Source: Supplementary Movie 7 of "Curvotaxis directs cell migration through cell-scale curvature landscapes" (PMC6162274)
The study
The authors make very smooth, edge-free surfaces shaped as 3D sinusoids (arrays of hills and valleys about the size of a cell), replicate them in PDMS, coat them with fibronectin, and film how cells behave on them.

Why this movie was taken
It is the late time point of live imaging of mouse mesenchymal stem cells on the S10/100 surface (10 µm amplitude, 100 µm period); a companion movie starts 30 min after seeding. No drug or genetic treatment is mentioned. Cells appear white to grey; the methods say live cells were stained with CellTracker Red dye and filmed as confocal Z-stacks. No separate nuclear marker is mentioned for this movie. The background colour is surface topography, from blue (concave) to yellow (convex); the surface was imaged at the end of the acquisition. Single panel. The printed clock runs from 16:00:00 to 18:40:00 (read as h:min:s after seeding) over 17 frames, so about 10 min apart if evenly spaced. Scale bar 100 µm.

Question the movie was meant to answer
16 h after seeding, where are the cells relative to the concave and convex areas, and how, if at all, do they move over the surface?

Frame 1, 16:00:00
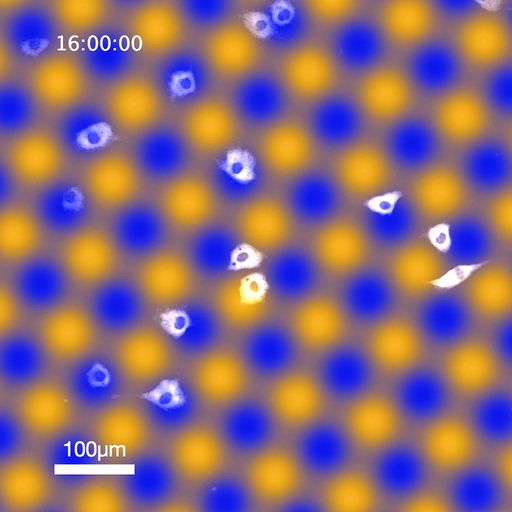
These mouse mesenchymal stem cells are adherent, contractile cells that normally grip fibronectin through integrins, push out actin-driven protrusions and pull themselves forward with actomyosin. Here the ground is a smooth landscape of 10 µm pits and hills, each about one cell wide, with saddle-like slopes between them and no edges to guide the cells. The experiment asks whether curvature alone can steer migration. From other work, human mesenchymal cells stretched over a convex surface have compressed, flattened nuclei, and the nucleus, linked to the cytoskeleton through the LINC complex, may act as a curvature sensor (PMC12502368).

At 16 h the cells are attached, spread and sparse, so most meet the surface without neighbours. Their distribution is already uneven: about ten of the sixteen or so have the nucleus, seen as a dark oval that CellTracker fills less than the cytoplasm, within 25 µm of a pit centre. Nearly half of the visible cell area lies on the most concave fifth of the surface, and only about a twentieth on the most convex fifth. Several others lie on slopes, and only one clearly sits on a convex area, touching or nearly touching a neighbour. Many cells in pits are compact and rounded, while one on the slope between hills is spindle-shaped, probably polarised for migration. This fits a preference for concavities, but one frame cannot separate settling there from active movement.

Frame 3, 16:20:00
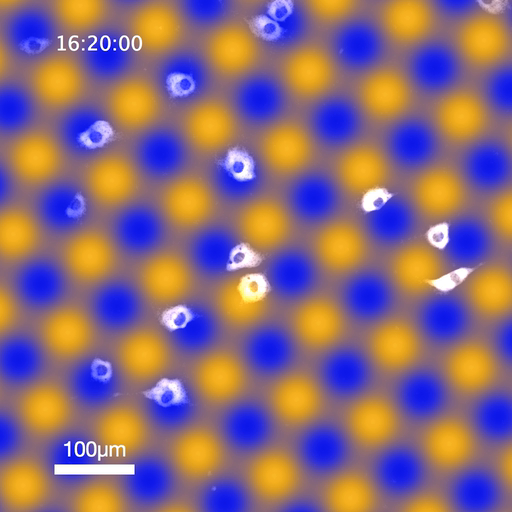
The cells are still motile at 16 h, but they mostly explore around their current positions. In 20 min the fastest nuclei move about 10 µm, a tenth of the surface period, and no cell crosses into another concavity.

Directions are mixed. One cell of the touching pair near the field edge slides about 8 µm into its neighbour's concavity, while the bright cell at a pit rim draws in its pointed end, rounds up and shifts about 7 µm outward onto the slope. One dim cell moves as far from mid-pit toward the rim, while another travels around the side of its pit with little change in distance from the centre. The spindle-shaped cell holds its tip near a hill flank and draws in the opposite tip, gliding along its long axis past the hill rather than over the top, which supports the idea that it is polarised. The cell on the convex area barely moves.

Curvature therefore probably acts as a weak bias on ongoing protrusion and actomyosin retraction, rather than trapping cells in pits. Two intervals are too few to separate that bias from random wandering.

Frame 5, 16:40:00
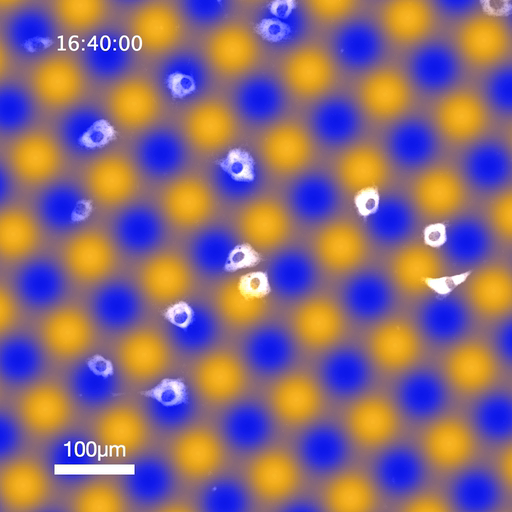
The cells keep repositioning by retracting one side and extending another, and the movement still goes both into and out of concavities. The lower cell of the touching pair continues about 5 µm into its neighbour's pit, so this is now a sustained descent rather than a single step; the original occupant's nucleus edges a few micrometres the other way, as if making room. In contrast, the bright rim cell withdraws its remaining pointed end by 16:30, then reorients so that its upper edge reaches the flank of a hill; its nucleus travels about 10 µm, partly along the rim, and ends about 6 µm farther from the pit centre. The two dimmer cells also move outward, by 4-6 µm.

The spindle-shaped cell shortens as one end retracts, while its body bows toward the nearby pit and its other tip stays on the hill flank. Actomyosin tension between the adhesions at its ends probably drives this. Its nucleus comes about 8 µm closer to the pit centre, one of the largest inward moves so far, and the nucleus of the cell on the convex area moves about 4 µm farther from the hilltop.

Several well-spread pit cells barely move. Concavities may therefore favour long residence, but they do not prevent exit.

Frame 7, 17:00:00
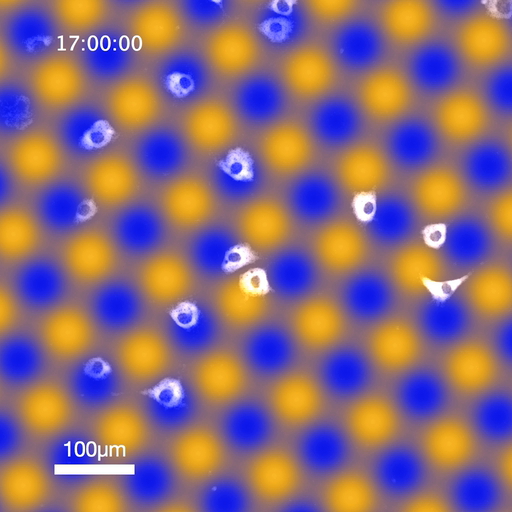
More of the moving cells now turn toward concavities than away, so the inward bias looks a little stronger, though still slow and reversible. The spindle-shaped cell shows it best: its two tips hold while its belly pushes into a third point aimed at the pit, and its nucleus moves about 8 µm the same way. Protrusion at that edge, with actomyosin pulling against the end adhesions, probably tows the nucleus downhill.

The upper cell of the pair near the convex area shifts its nucleus about 5 µm pitward, opening a gap from its neighbour, and another rim cell moves inward by about 3 µm. One dim cell reverses its outward drift, while the other continues out by about 6 µm. The bright rim cell slides along the rim away from the hill, so its exit has stalled.

In the shared pit, the incoming cell still advances a few micrometres while the original occupant's nucleus shifts about 4 µm outward. The two stay close, so contact with the newcomer may be pushing or steering the occupant off centre.

A faint, grainy cell abruptly covers a pit at the left edge of the field; it appears too fast for crawling at these speeds, so I would not count it as migration.

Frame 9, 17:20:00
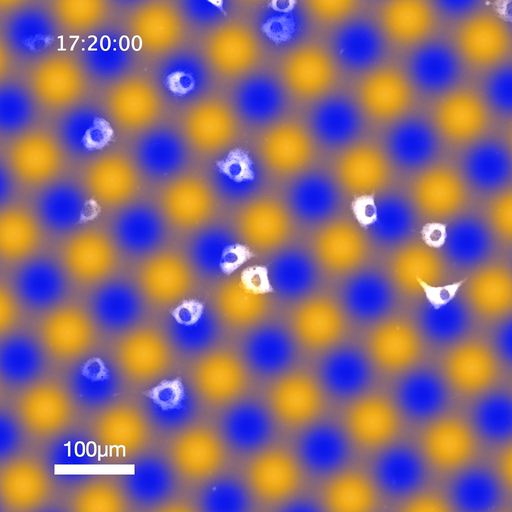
The former spindle cell continues its descent, now slightly more slowly: its nucleus moves about 7 µm farther toward the concavity, and its leading lobe enters the pit rim. The arms behind thin into trailing strands still anchored upslope, including on the hill flank. Actomyosin contraction is probably pulling the body forward faster than those adhesions release, so the tow mechanism holds up.

The pair near the convex area also moves a few micrometres apart. The upper cell's nucleus shifts pitward, while the hill cell draws out sharp corners on the side facing a different pit and its nucleus creeps that way, perhaps an early sign of departure.

The bias is still imperfect. One dim cell moves slightly inward again, the other continues out about 2 µm, a cell in a lower pit drifts about 3 µm outward, and the bright rim cell regrows a pointed end along the rim with little radial progress. In the shared pit, the newcomer's nucleus now lies nearer the centre than that of the original occupant, which has moved out toward the rim. Most pit cells reshape their margins around nearly stationary nuclei, consistent with concavities prolonging residence.

The grainy cell at the left edge is gone by 17:10, so it was probably loosely attached or floating.

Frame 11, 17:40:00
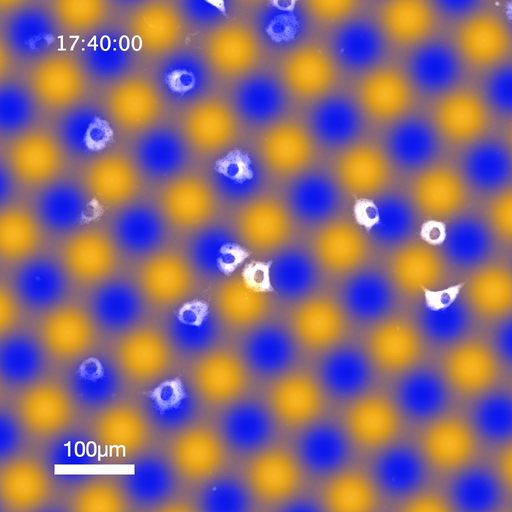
The inward bias strengthens as cells release their upslope holds. The former spindle cell's arm on the hill flank shortens by about 10 µm and its other arm draws in slightly. Its body broadens into the pit rim as the nucleus advances another 5-6 µm. This is what would be expected if trailing adhesions are finally yielding to actomyosin tension, completing the tow.

The hill cell's nucleus shifts 4-5 µm toward the neighbouring pit, and much of its body has cleared the convex area. Its facing edge is pulled between two corners, probably adhesion sites, so the earlier hint of departure now looks real. The bright rim cell also turns back: its nucleus moves a few micrometres pitward, leaving a thin strand toward the hill, so its exit has reversed rather than merely stalled. A cell in a lower pit also moves inward.

The bias remains probabilistic: the rounded cell on the slope and one dim cell drift 2-3 µm outward, close to the measurement limit, while the other dim cell moves about 4 µm mostly sideways around its pit. Most pit cells hold their nuclei nearly still.

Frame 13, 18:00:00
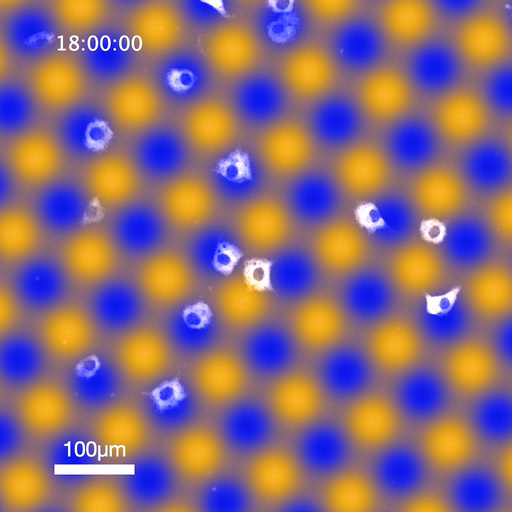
Cells near the pits are now moving downhill together, by both trailing retraction and new protrusion. The bright rim cell, having lost most of its hillward strand, sends a thin extension into the pit by 17:50; this lengthens by 18:00, and the nucleus follows about 4-5 µm. This reversal therefore now looks like re-polarisation, probably with new adhesions forming on the concave side.

The former spindle cell draws in its upslope arms, chiefly the one on the hill flank, and its nucleus descends another 6 µm, consistent with continued tow. The upper cell of the separated pair draws in its trailing side as its nucleus moves about 6 µm, ending some 4 µm closer to the pit centre, and the cell in the pit below moves about 7 µm along an oblique path that also brings it about 4 µm closer.

The hill cell's departure has slowed: it keeps its corners and its nucleus shifts about 3 µm without coming nearer the pit. Both dim cells still drift outward, by roughly 3-4 µm, so the bias remains probabilistic. The other pit cells mostly keep their nuclei in place.

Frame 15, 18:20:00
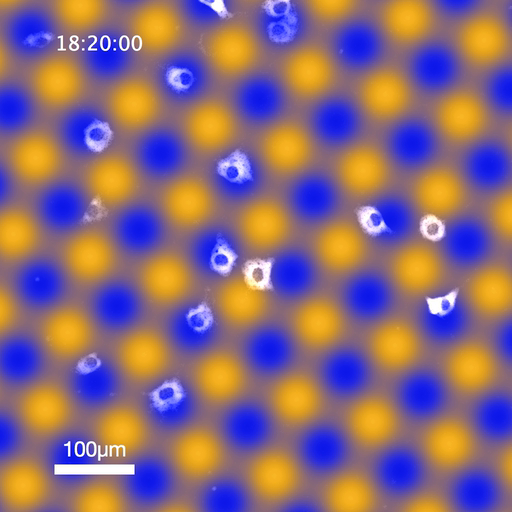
The downhill movement slows overall as some cells already at a pit turn to moving within it. The bright rim cell's thin pitward extension broadens into a wedge. Its body lines up behind it, and its nucleus travels about 5 µm, mostly along the rim. A wedge with the body aligned behind it suggests the new front has become a load-bearing protrusion, probably through maturing adhesions.

The upper cell of the separated pair draws its rear further from the hill and extends a tapered front across the pit, although its nucleus gains only about 2 µm. In the pit below, the nucleus moves some 5 µm, mostly sideways rather than inward. In the shared pit, the original occupant, which had been displaced toward the rim, moves its nucleus about 6 µm back in beside the newcomer, so contact with a neighbour does not exclude return.

The former spindle cell descends only 2-3 µm and still holds both arms, so its tow is incomplete. The hill cell has stalled. The rounded slope cell and the dim cell at a lower pit drift another 3 µm outward, keeping the bias probabilistic.

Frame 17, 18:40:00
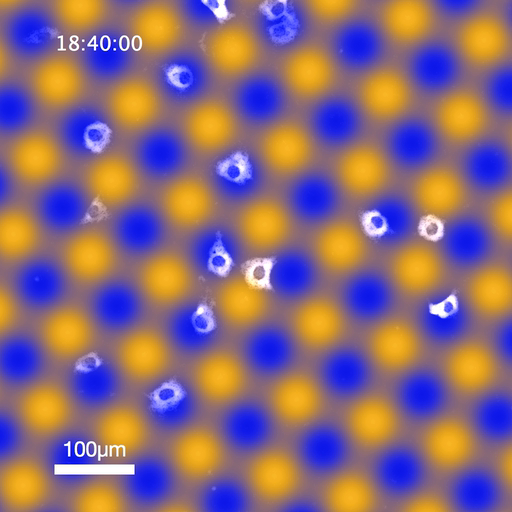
The cells are now mostly adjusting their hold within or beside concavities. The bright rim cell withdraws most of its pitward wedge between 18:30 and 18:40, leaving a faint remnant, and rounds up, while its nucleus slides about 4 µm, mainly along the rim. This weakens my earlier reading that the wedge had become a stable, load-bearing front; its adhesions probably failed to mature.

The former spindle cell shortens both arms as its nucleus shifts about 5 µm, only about 2 µm of it toward the pit centre, consistent with late release of its tow. The cell in the pit below the separated pair narrows and shifts its nucleus about 6 µm, ending slightly closer to the rim and trailing a fine strand, so movement within pits is not always inward. The hill cell and slope cell barely move. A bright cell that has been entering at the field edge shows its nucleus in a pit, with its front reaching up onto the slope.

By the end, about thirteen of sixteen cells, including that newcomer, lie in or at the rim of a concavity, and none sits on a hilltop. With no hilltop crossing seen, curvature probably biases ongoing protrusion and contraction toward concavities without locking cells there.

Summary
Adherent stem cells probably extend actin-driven protrusions, grip fibronectin and pull the nucleus and body after them with actomyosin, on ground that differs only in curvature. From 16:00 the cells were motile but slow, mostly moving a few micrometres in 20 min. Many pit cells reshaped their margins around nearly stationary nuclei. The clearest descent was the spindle cell: it began on a saddle between two hills, bowed pitward by 16:40, pushed a lobe into the rim by 17:20 and drew in its upslope arms by 18:40, carrying its nucleus about 44 µm closer to the pit centre. One cell entered an occupied pit by 16:40 and took its centre, while the original occupant's nucleus was displaced about 15 µm outward by 17:40 and then came partly back. The upper cell of the central pair moved about 20 µm inward. The hill cell left its convex area by about 18:00, then stalled. The bright rim cell moved about 12 µm outward and returned, with almost no net radial change. Three cells moved 14-22 µm outward: both dim cells and the rounded slope cell. Curvature therefore biases movement without locking cells in place.

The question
At 16 h most cells already favour concavities, and they approach or leave them by slow, intermittent crawling. Nuclei within about 25 µm of a pit centre rise from about 10 of 16 to 13 of 16, although that zone covers only about a fifth of the surface; among the 15 cells present throughout, the rise is about 10 to 12. Visible cell area on the most concave fifth grows from about 46% to 56%, and on the most convex fifth falls from about 5% to 1%. In the companion movie the corresponding values are about 20% and 15% at 30 min, close to chance, and 34% and 11% by 4.5 h, so the concave preference builds up after attachment rather than being set by where cells land. One cell starts on a convex area and none remains there. No hilltop crossing is seen. Placement is answered clearly (16:00, 18:40), and inward movement partly: 16:40 to 18:40 shows real descents, but also exits. Few cells, one cell replaced at the field edge, and no flat control prevent measuring the bias precisely or identifying its mechanism. In other work on larger spherical surfaces, human mesenchymal cells crawled faster on concave ground but were spread evenly (PMC5323878), so accumulation may depend on curvature scale or surface shape.

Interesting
First, two of the three outward movers, the rounded slope cell and one dim cell, end within about 5-11 µm of a saddle, and the hill cell stalls about 15 µm from one. Saddles could be passes between pits or secondary resting sites, although the spindle cell left one for a pit and the other dim cell has not approached one closely. Confidence is low; longer tracking of many cells against mean and Gaussian curvature would test it.

Second, the spindle cell moves sideways while its ends stay anchored. A bridging cell may slide downhill because contractile tension shortens it across the concavity. I am confident of the shape sequence, but not of the force. Blebbistatin or laser cutting of one arm, with paxillin imaging and side-view stacks, would test it.

Third, two cells share one pit from 16:40 to 18:40 with nuclei about 25-35 µm apart. As the newcomer takes the centre, the occupant moves toward the rim and then back. This looks like a balance between contact repulsion and attraction to the concavity, perhaps with cell-cell adhesion. The exchange is clear, though the occupant is partly cut by the field edge, and its cause is uncertain; cadherin blockade, and comparing pair separation times in pits and on flat fibronectin, would distinguish these.

